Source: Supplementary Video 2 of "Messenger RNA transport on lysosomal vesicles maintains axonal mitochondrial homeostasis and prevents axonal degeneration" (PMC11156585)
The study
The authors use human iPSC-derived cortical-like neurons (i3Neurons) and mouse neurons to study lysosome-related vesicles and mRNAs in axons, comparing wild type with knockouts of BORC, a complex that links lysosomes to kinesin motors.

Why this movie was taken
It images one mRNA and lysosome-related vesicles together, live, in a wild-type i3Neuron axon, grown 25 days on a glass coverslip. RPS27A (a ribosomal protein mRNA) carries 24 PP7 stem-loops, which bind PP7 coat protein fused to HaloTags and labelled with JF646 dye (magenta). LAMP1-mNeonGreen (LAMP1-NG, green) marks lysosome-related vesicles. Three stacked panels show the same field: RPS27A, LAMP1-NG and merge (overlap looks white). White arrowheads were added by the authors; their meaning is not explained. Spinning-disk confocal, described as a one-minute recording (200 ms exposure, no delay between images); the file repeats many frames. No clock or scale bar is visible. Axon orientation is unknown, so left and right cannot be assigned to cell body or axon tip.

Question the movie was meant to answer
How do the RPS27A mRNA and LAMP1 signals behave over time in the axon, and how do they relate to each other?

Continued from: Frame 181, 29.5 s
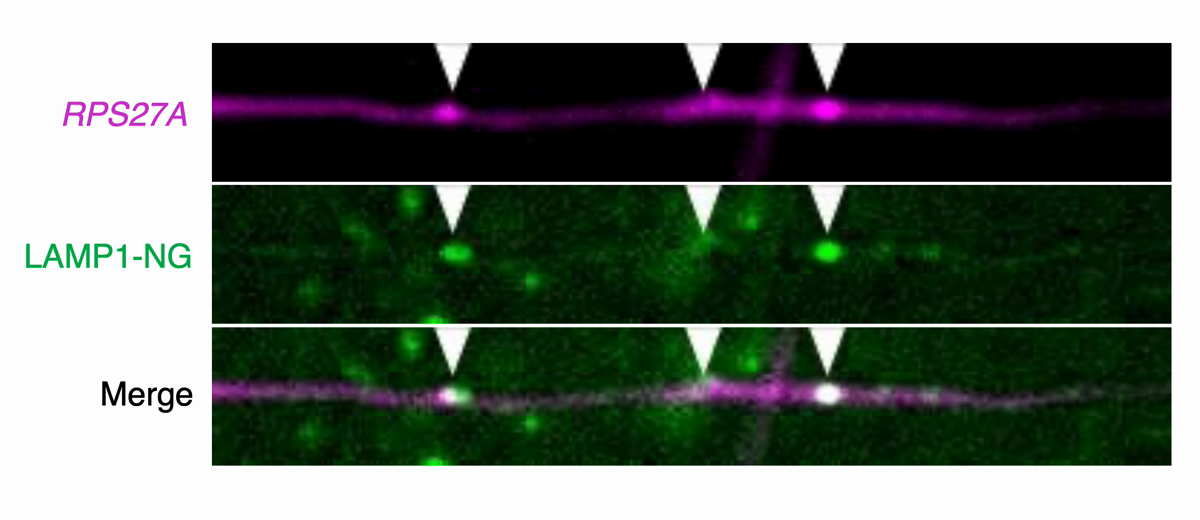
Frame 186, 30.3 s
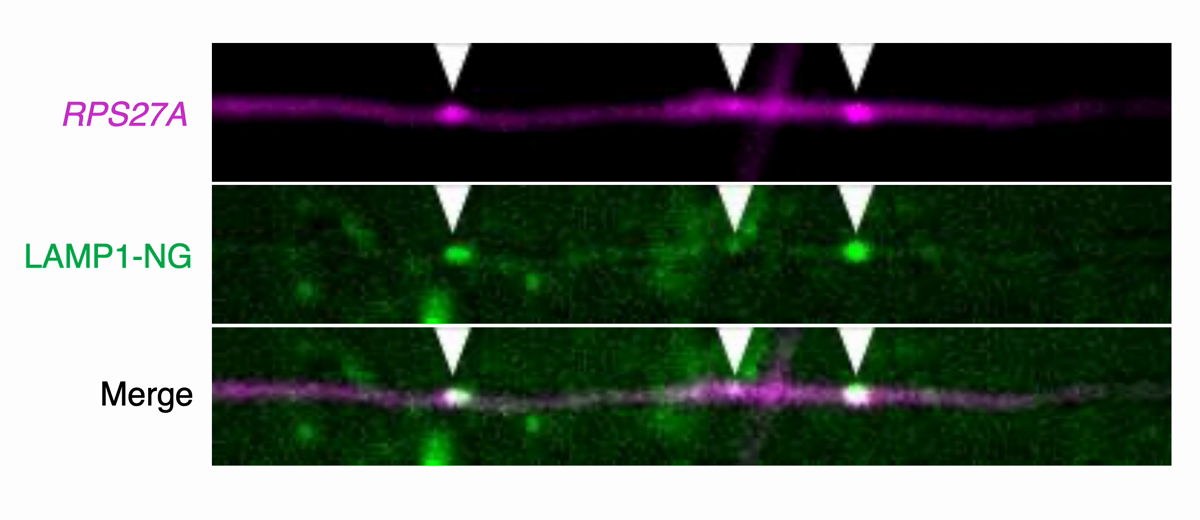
The axon advances the leading and small RPS27A-LAMP1 pairs together in this short step, the small one covering about two-thirds of the leader's distance, while the trailing pair stays stalled. The small pair's weak LAMP1 spot is distinct again just before the crossing, and a local mRNA peak sits on it. This makes its co-transport more convincing than in the last note, although LAMP1 signal beside the axon lies close by and could contribute. The unequal steps, like the earlier opposite changes of pace, favour separate motors over a link between the two.

The leader's mRNA stays on its vesicle and leaves no peak behind, so the tether holds well beyond the crossing. The trailing mRNA edges toward its nearly stationary LAMP1 vesicle, a shift within the pair's usual jitter. A stall on the same axon while others run argues against bulk flow or axon drift. A strong LAMP1 signal lies off this axon beside the stalled pair without RPS27A, probably in an unlabelled process.

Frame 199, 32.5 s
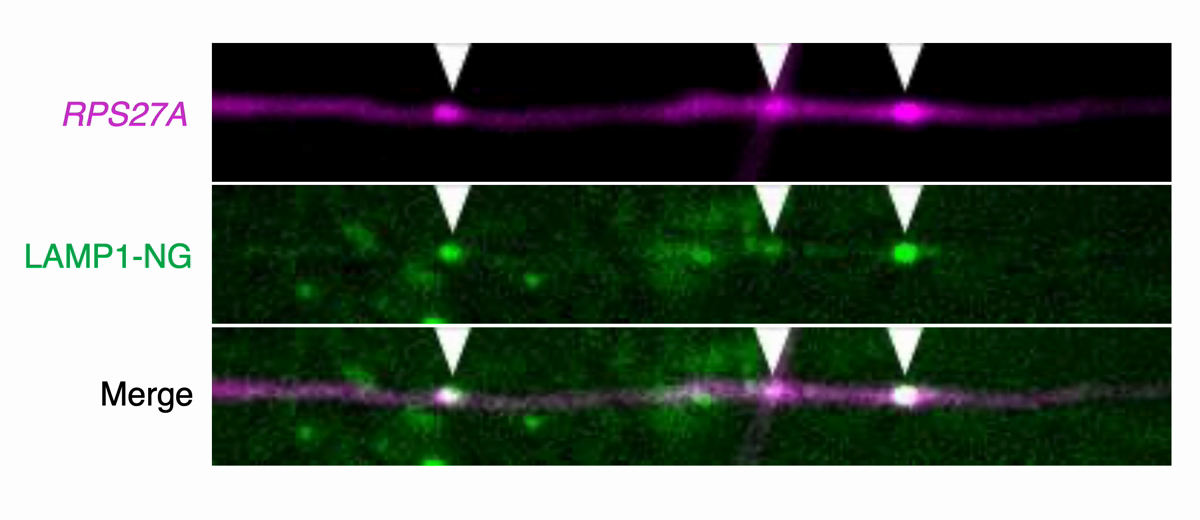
The axon keeps two RPS27A-LAMP1 pairs running in the same direction while the third, stalled pair slips slightly backward. The leader advances steadily and the small pair follows a little slower, so their gap widens modestly. Just before the crossing, the small pair's LAMP1 becomes compact with an mRNA peak on it, the best evidence yet that this dim vesicle carries RPS27A. On reaching the crossing, its mRNA overlaps the other neurite's signal and cannot be judged alone.

The leader's mRNA briefly lies ahead of its vesicle and then realigns, while the trailing mRNA shifts backward before LAMP1 catches up. In each case the mRNA is displaced the way its pair is moving, as expected if RPS27A is captured shortly after LAMP1, so these offsets do not need a flexible tether. The trailing pair's small reversal may reflect kinesin and dynein in tug-of-war, but relaxation or jitter of an anchored vesicle is possible.

The leader closes on a faint, nearly stationary LAMP1 spot ahead. Another LAMP1 spot at the edge of the thick stretch lacks a distinct RPS27A peak, so not all vesicles carry detectable mRNA.

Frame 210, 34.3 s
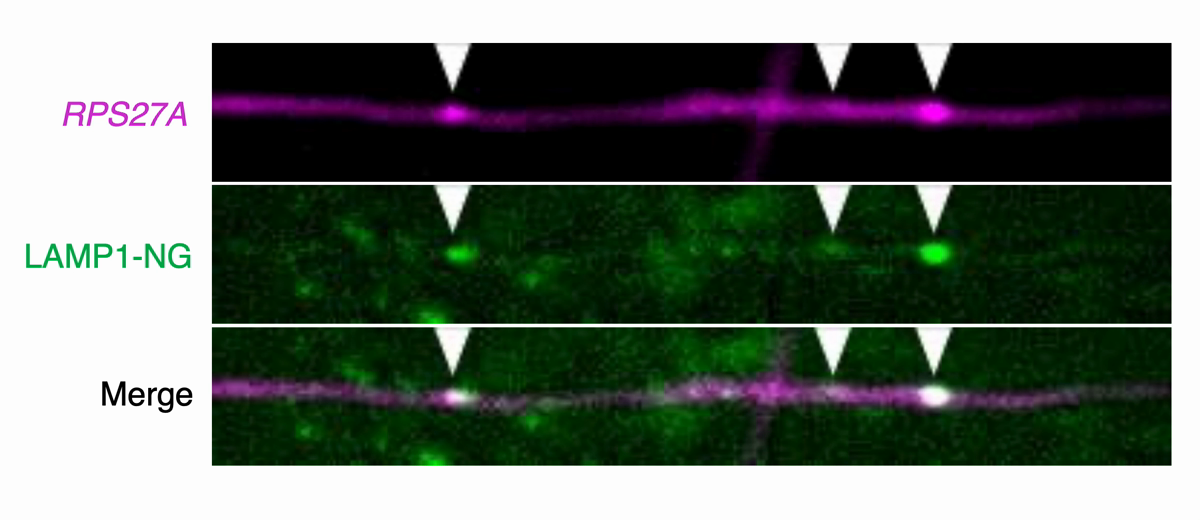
The axon now speeds up its small RPS27A-LAMP1 pair, which clears the crossing and gains on the leader, while the leader slows to about half its previous pace. The small pair covers more than twice the leader's distance, mostly in the second part of the interval. Their gap therefore narrows after widening, again favouring separately regulated motors over a fixed link. A local hindrance at the crossing could have held the small pair back earlier.

Its mRNA peak is present just beyond the crossing when LAMP1 is barely detectable, and it advances as LAMP1 returns. RPS27A at the crossing falls, so some of that signal probably travelled with the vesicle, but this pair's co-transport remains less secure than the leader's.

The leader's mRNA stays on its vesicle as it reaches the faint, nearly stationary LAMP1 spot ahead, which can no longer be separated from it. Crowding by that resident vesicle may explain the leader's slowing, but a change in its own motors would look the same. The trailing pair recovers its small backward slip and stalls again, with mRNA slightly behind LAMP1, so that reversal was probably jitter rather than a return run.

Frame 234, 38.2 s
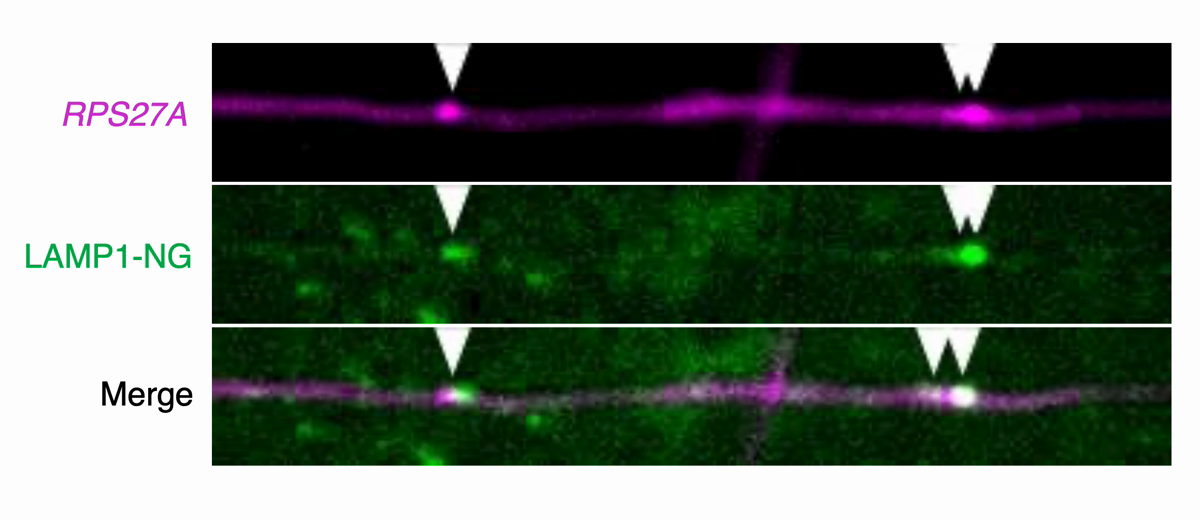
The axon's small RPS27A-LAMP1 pair catches up with the leader, covering about three times its distance. The leader almost pauses at first and then only creeps on at its reduced pace, while the small pair runs on about as fast as the leader did before it slowed. A vesicle that once crept at a third of the leader's speed now outruns it, so the pace probably reflects how many motors are engaged at the moment rather than vesicle identity. A fixed link or towing cannot explain a closing gap.

Beyond the crossing, the small pair shows a distinct mRNA peak on its LAMP1 spot, and both advance together until they reach the leader. This makes its co-transport more secure than the last note allowed. By the end its signals form a short tail on the leader's, which shows contact or overlap, not fusion.

The trailing pair stays stalled. Its mRNA and LAMP1 edge forward and back together, and the small lag between them, after widening briefly, ends about where it began.

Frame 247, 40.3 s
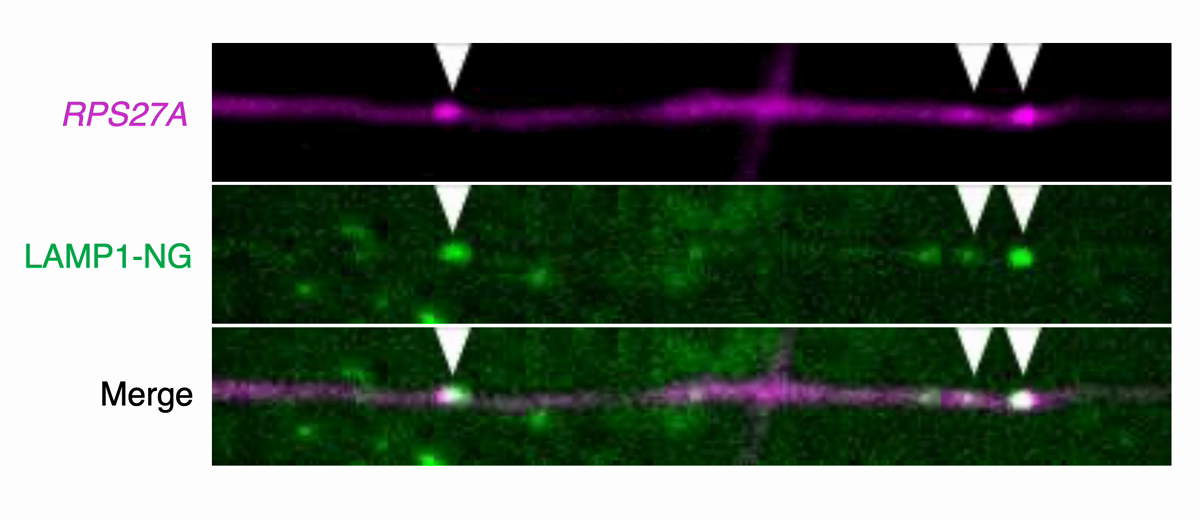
The axon now separates its small RPS27A-LAMP1 pair from the leader again, so their contact was most likely close passage or brief docking rather than lasting fusion, although fission cannot be excluded. The leader speeds up to about twice its recent creeping pace. The small pair first follows just behind, then stalls, and the gap opens. It had been outrunning the leader moments earlier, so its motors probably disengaged or were opposed, and the contact created no lasting link.

RPS27A mRNA separates along with the vesicles: a compact, strong peak leaves with the leader, and a weaker peak stays on the small LAMP1 spot. This strengthens the case for the small pair's own tethered cargo.

A dim LAMP1 vesicle becomes distinct behind the small pair and stays nearly still, without a clear RPS27A peak. It lies close to where the nearly stationary spot ahead of the leader had been, so it is most likely that same resident vesicle, now passed by both pairs. The trailing pair remains stalled, its mRNA still slightly behind LAMP1.

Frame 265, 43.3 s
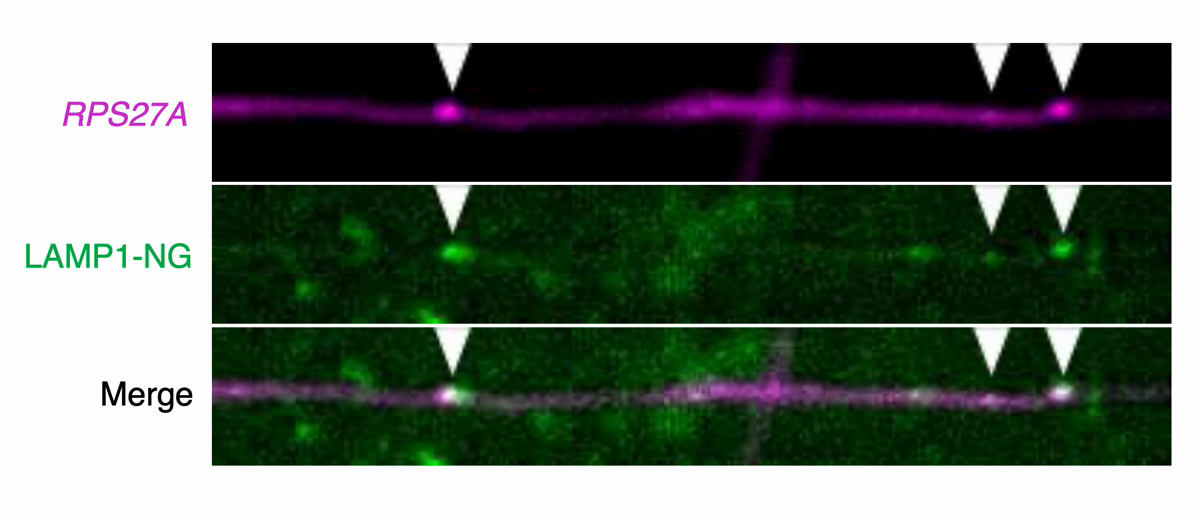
The axon keeps its leading RPS27A-LAMP1 pair running while the small pair resumes the same direction, so its stall was only a pause. The small pair nearly matches the leader at first, then slows to a creep. The leader also slows gradually, but still gains ground and the gap widens. Intermittent motor engagement on each vesicle explains this better than a link left over from their contact.

The leader's mRNA and LAMP1 turn together along a bend and reach the edge of a dimmer, probably thinner stretch of axon, both weakening somewhat on the way. A compact mRNA peak persists where the axon's own RPS27A falls, so it reflects carried mRNA rather than local axon thickness. The small pair's mRNA is hard to see against the thicker axon, but it still raises RPS27A above that site's usual level and moves with its LAMP1 spot.

Just ahead of the leader, LAMP1 appears beside the axon and then across it without an RPS27A peak, probably a vesicle in a crossing, unlabelled process. The dim vesicle behind the small pair hardly moves, and the trailing pair stays stalled with its mRNA still slightly behind LAMP1.

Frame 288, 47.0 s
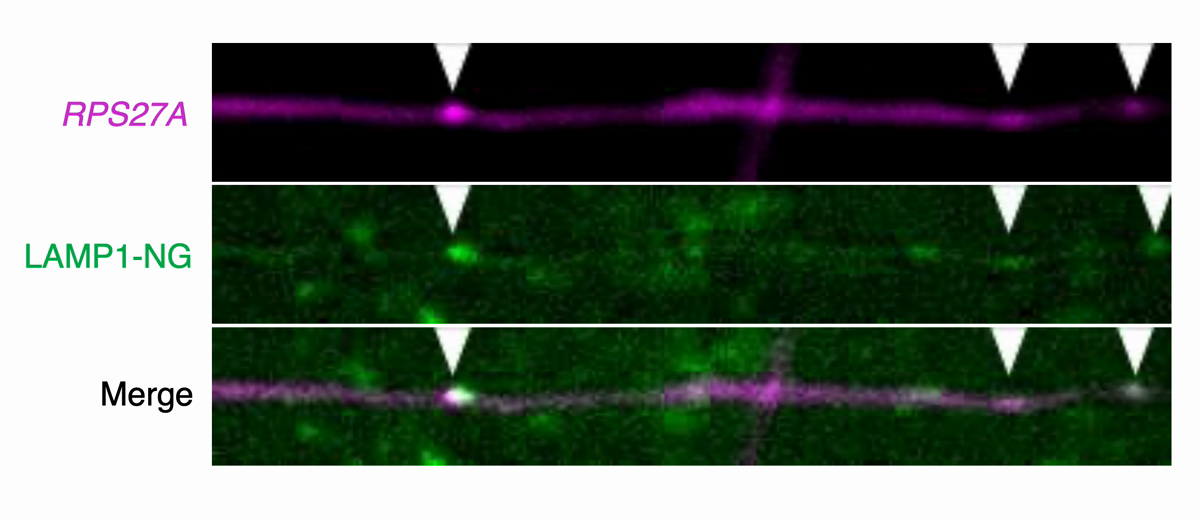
The axon carries its leading RPS27A-LAMP1 pair steadily through the thinner stretch toward the edge of the field, in nearly equal steps, so the gradual slowing noted before did not continue. The leader passes the LAMP1 signal crossing its path and emerges with its mRNA, which supports that signal belonging to another process. Both its signals drop sharply and together, with no mRNA peak left behind. The vesicle has therefore probably risen or sunk out of focus; selective mRNA loss would have dimmed RPS27A alone. Its LAMP1 finally appears ahead of its mRNA only because the LAMP1 panel advances before the other two, so this is not detachment.

The small pair creeps slightly forward, then stalls. Its mRNA peak becomes clearer on weak LAMP1, so its co-transport is more secure than in the last note, although a thicker axon there may contribute.

The trailing pair stays stalled, with its mRNA still slightly behind LAMP1; the two barely edge forward together.

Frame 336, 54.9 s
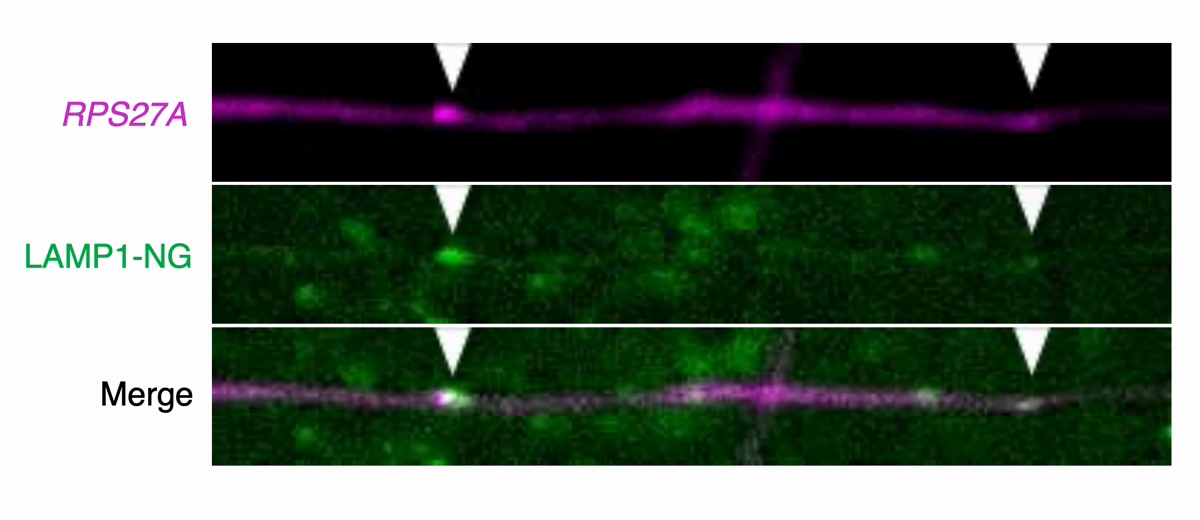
The axon has now delivered its leading RPS27A-LAMP1 pair out of the field, and no mRNA peak remains along the thinner stretch it crossed. As far as it could be followed, the mRNA was not dropped off on the way.

The small pair stays stalled for about five seconds, then resumes in the same direction at a slow creep. Its mRNA peak advances with it, although LAMP1 fades nearly to background in the last step. Restarting after the leader has gone fits its own motors re-engaging and needs no pull from a neighbour. The dim vesicle behind it hardly moves and shows no distinct mRNA peak.

The trailing pair remains stalled. Its mRNA and LAMP1 waver and end slightly backward together, keeping their small offset, probably jitter of a tethered, anchored unit.

A strong LAMP1 vesicle runs rapidly outside this axon, probably in an unlabelled process. A faint RPS27A speck appears with it, but bleed-through could explain that.

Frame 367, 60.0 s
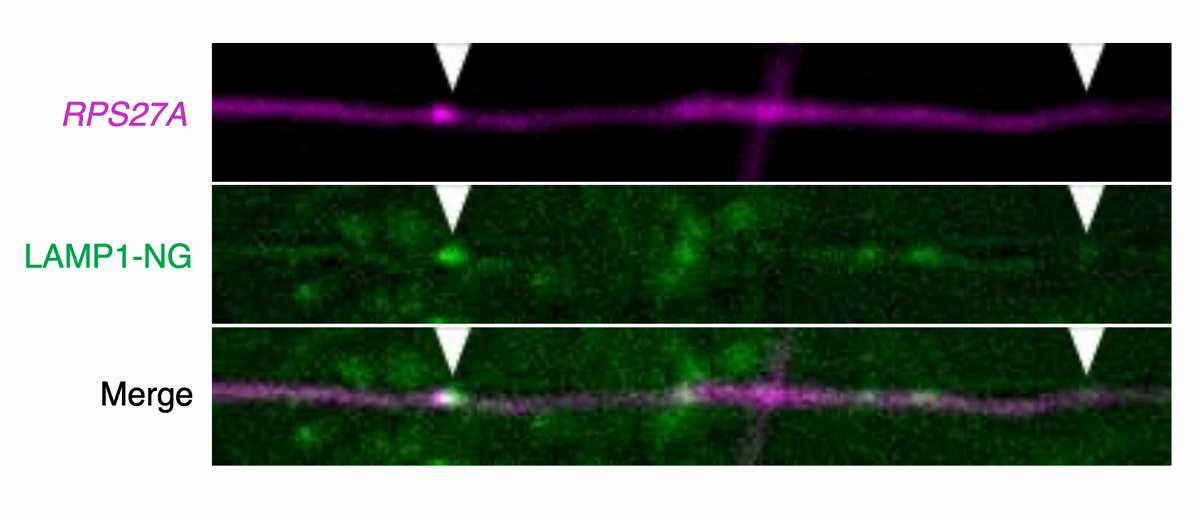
The axon sends the small RPS27A-LAMP1 pair into the thinner stretch: it picks up over successive steps, slows briefly and then moves on. The leader is long gone, so this run again points to the pair's own motors. A faint mRNA peak advances with dim LAMP1; by the end LAMP1 barely exceeds background while the mRNA peak can still be followed, so co-transport there is likely but less certain.

A LAMP1 vesicle becomes distinct behind this pair and most likely runs rapidly the opposite way, overlapping the nearly stationary dim vesicle and emerging beyond it. It brings no moving RPS27A peak, so traffic stays bidirectional and mRNA loads differ.

The trailing pair remains stalled, its mRNA jittering just behind LAMP1 without detaching. Across the recording, RPS27A peaks ran, paused and separated with their vesicles, best shown by the two strong pairs. That supports tethering to lysosome-related vesicles, but this wild-type movie shows neither the tether nor its dependence on BORC, and does not show translation.

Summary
Neurons can supply distant axon regions by moving mRNAs for local translation. Here, RPS27A mRNA peaks travel with LAMP1 vesicles, probably tethered to them and pulled by microtubule motors. By about 6 s, one of two strong pairs had run up to its paused neighbour. The joined spot moved on (9.8 s), then split at about 11 s into two pairs, each keeping an mRNA peak. The leader caught a dim RPS27A–LAMP1 vesicle at about 13 s and ran on, while the other strong pair slowed around 19.7 s and stayed nearly stalled from about 23.6 s to the end. A small pair, probably that same dim vesicle, separated from the leader at about 21 s, caught it again at 38.2 s as the leader slowed, and separated by 40.3 s. The leader left the field at about 48 s, with no mRNA peak left behind. The small pair restarted alone and had become very faint by 60.0 s. Their changing, unequal speeds suggest separately regulated motors. Other LAMP1 vesicles ran in both directions, or stayed nearly still in the axon, with little or no detectable RPS27A, so traffic was bidirectional and mRNA loads differed.

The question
The movie answers this clearly for the two strong pairs and partly for the system as a whole. RPS27A peaks ran, paused and separated with their LAMP1 vesicles: they joined by about 6 s, split at about 11 s, ran at different speeds at 15.7–19.7 s, and the leader's mRNA passed the crossing on its vesicle at 27.5–29.5 s. The stalled pair also stayed together to 60.0 s. The small pair supports the same reading less securely, best at 34–41 s. Sustained shared motion makes chance overlap unlikely, but the movie cannot show the tether, travel direction relative to the cell body, motor identity, BORC dependence or translation.

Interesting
1. *Contact without lasting merger.* Strong pairs met and parted at about 6–11 s, and the leader and small pair at about 37–40 s, each keeping mRNA; an earlier contact of the leader with a dim pair (about 13–21 s) probably did the same. This could be close passage or brief docking; I am fairly sure they separated, but unsure whether they fused briefly or exchanged mRNA. Super-resolution imaging with two vesicle content dyes and two distinguishable mRNA tags could test this.

2. *A long stall with cargo retained.* One pair stayed nearly still for over 35 s while others ran on the same axon. The stall is clear; its cause is not. It might be anchoring, opposed motors or a translation site. Imaging microtubules, mitochondria and a nascent-peptide reporter, with acute motor inhibition, could separate these.

3. *An mRNA–LAMP1 offset that follows speed.* In both strong pairs, the mRNA lay farther forward relative to LAMP1 the faster the pair moved, by about a third of a second of travel, on top of a small, nearly constant backward shift. Capturing RPS27A shortly after LAMP1, with slight misregistration, explains most of this, so it is weak evidence for a flexible tether. The stalled small pair had almost no lag (about 50 s) where the strong stalled pair had one, so a granule held to one side of its vesicle remains possible. Simultaneous two-camera imaging with bead alignment could test it.

